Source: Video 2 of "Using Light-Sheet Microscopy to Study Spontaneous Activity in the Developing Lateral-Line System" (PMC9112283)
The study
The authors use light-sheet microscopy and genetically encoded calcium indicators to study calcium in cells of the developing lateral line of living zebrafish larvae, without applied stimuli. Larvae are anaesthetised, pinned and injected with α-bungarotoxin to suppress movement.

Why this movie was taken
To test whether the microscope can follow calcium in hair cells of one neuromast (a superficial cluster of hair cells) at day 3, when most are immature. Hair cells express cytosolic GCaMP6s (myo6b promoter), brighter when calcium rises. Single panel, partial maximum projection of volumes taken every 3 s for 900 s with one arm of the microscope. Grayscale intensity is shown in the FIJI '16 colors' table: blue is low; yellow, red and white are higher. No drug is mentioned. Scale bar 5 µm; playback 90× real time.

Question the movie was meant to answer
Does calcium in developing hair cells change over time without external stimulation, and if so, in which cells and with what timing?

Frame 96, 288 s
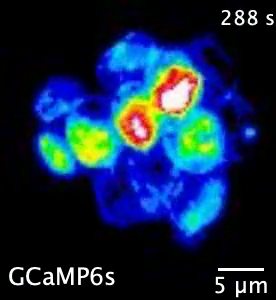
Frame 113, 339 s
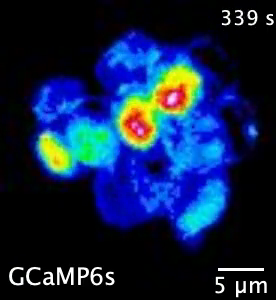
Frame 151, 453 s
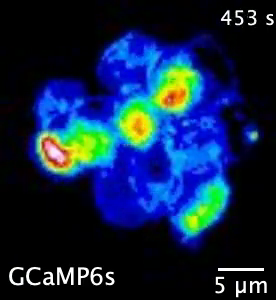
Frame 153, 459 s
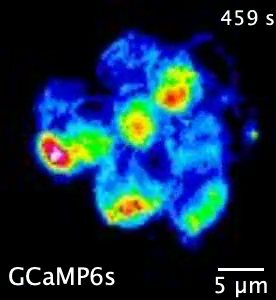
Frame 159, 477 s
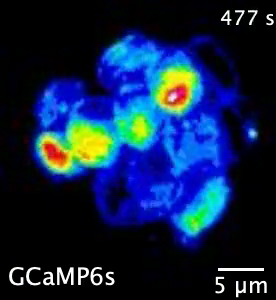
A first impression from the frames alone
The solitary transient is preceded by about 150 s in which the cell's dark pocket is filled in, suggesting a raised baseline before firing. Up to about 258 s (frame 86) this cell has a distinct near-black pocket. The pocket is fainter at 282-288 s and absent in every sheet frame shown from 309 to 453 s. The cell fires at 456-474 s, and at 477-489 s the pocket is back. This suggests a slow rise in resting calcium (or sensor signal) that ended with the discharge. It also changes the reading of the post-event 'undershoot': if the pre-event level was already raised, part of the fall below it may be a return to the original baseline. A slow store leak, gradual depolarisation or store overload could bring a cell to threshold in this way. The earlier notes called this cell simply quiet. A stepped colour table exaggerates small differences near its lowest steps, so the size of the rise needs measuring.

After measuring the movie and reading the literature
Quiet hair cell brightens slowly before firing
One faint hair cell in a baby zebrafish became slightly brighter for almost three minutes before its one big calcium burst and then dropped lower than before, but one burst in one cell cannot show that the slow rise caused it.

The causal reading is not established: of 3 slow rises in this cell 1 ended in a discharge, and of 2 comparable solitary events in the movies opened 1 had a ramp before it. The observation itself stands, in one cell.

The cell is a large faint hair cell that fires brightly once (456-474 s). Near-black pixels in its interior, mostly several hundred per frame in the minute before 285 s, fall to near zero by 306 s and stay so until the discharge; they are back at 477 s, more numerous than before. The pocket rises by about 0.6 of a colour step over 75-90 s and then looks flat; pixels crossing the next threshold double by 453 s. The rise is about 4% of the discharge's height.

Simple artefacts do not account for it. The image hardly shifts sideways. The central neighbour is equally bright when the pocket is dark and when it is full. Of dim blocks, 64% in the cell but 6% outside are brighter on the plateau than both before and after. Some measures are less clear. The cytoplasm's own step (+0.19) is within its usual swings and no larger than in one outside gap (+0.23); the surround at the cell's left edge follows the pocket; strands on the right rearrange near the onset. A change in depth or shape therefore remains possible. The pocket's return within one frame as the discharge decays favours a signal tied to activity, but no z-stack is available.

The best reading, inferred, is a slight rise in calcium reset by the discharge. Cell level was 0.87 just before the ramp, 1.17 on the plateau and 0.72 afterwards, so about two thirds of the fall is a return and one third a true undershoot, lasting about 75 s. The cell had opened the movie at about 1.0, so this split depends on the reference.

A smaller fill at 168-195 s ended only in a blip, and a rise at 780-900 s had not led to firing when the movie ended. Movie 4's HC5 was flat before its solitary event and not lowered after it; HC1 climbed gradually before larger activity.

The passages and figures opened do not discuss this, and the paper's moving baseline would tend to remove it. Slow baseline rises are known in mouse inner hair cells. Thapsigargin left hair-cell activity in place. Mechanism is untested. The deciding test is raw stacks from many quiet cells, aligned to single discharges, with a calcium-insensitive reference colour.

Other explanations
Slow wandering of resting calcium, coincident with the discharge: 50%. For: 2 of 3 slow rises in this cell did not end in a discharge, Movie 4 HC5 had none, Movie 6's faint cell drifts (dark share 0.71 to 0.48 to 0.54). Against: the largest pocket rise of the movie is the one before the discharge.
Focus or shape change moving a dark region (perhaps the nucleus) within the 6-um projection: 25%. For: strands on the right shift around f92-120, the strand patch on the plateau resembles before at 0.84 but after at 0.92, left-edge surround follows the pocket (r=0.64), no z-stack. Against: that strand layout persists after the discharge (0.92) while the pocket has returned, and the return takes one 3 s frame (f158-159). A contraction or swelling tied to firing is not excluded.
Neighbour glow: about 5%. Pocket is 0.34-0.37 when the central neighbour is 11.3-12.0 but 1.02 at 11.3, and stays 0.98 when it falls to 9.4; other neighbours correlate negatively over the ramp (-0.52 to -0.66 for three) or near zero.
Colour-table or compression alone: about 5%; it exaggerates the look. Bleaching cannot cause a rise.

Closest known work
Nearest opened: PMC6262317 (keyword passages). Same: immature hair cells with spontaneous rises of 10-20 s separated by silence, and a slow calcium baseline increase 'sometimes observed'. Differs: mouse inner hair cells, ascribed to reduced extrusion over the experiment and subtracted; no link to a single event. PMC9112283 (source, opened): same cell type, uncommented slow rise in HC1, no baseline-before-event analysis. PMC6879205 (keyword passages): spontaneous presynaptic and mitochondrial calcium in developing zebrafish hair cells; resting cytosolic calcium only before and after drugs. PMC5895622 (search result only, not opened): synaptically silent hair cells. Left as new: in 1 fish hair cell, a slow rise reset by its discharge. My six searches found no such description, which is a limited search.

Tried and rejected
Neighbour glow (six neighbours, matched-brightness windows), sideways drift (silhouette registration), general dim-cell brightening (control regions and 331 blocks), pure colour quantisation (two thresholds). Structure-patch correlation for focus change was inconclusive. The Movie 3 block search gave repeated supporting-cell events and contaminated windows, so it was not used. The Movie 4 HC5 signal was above, not below, its earlier baseline after its event, so the undershoot is not shown to be general either.

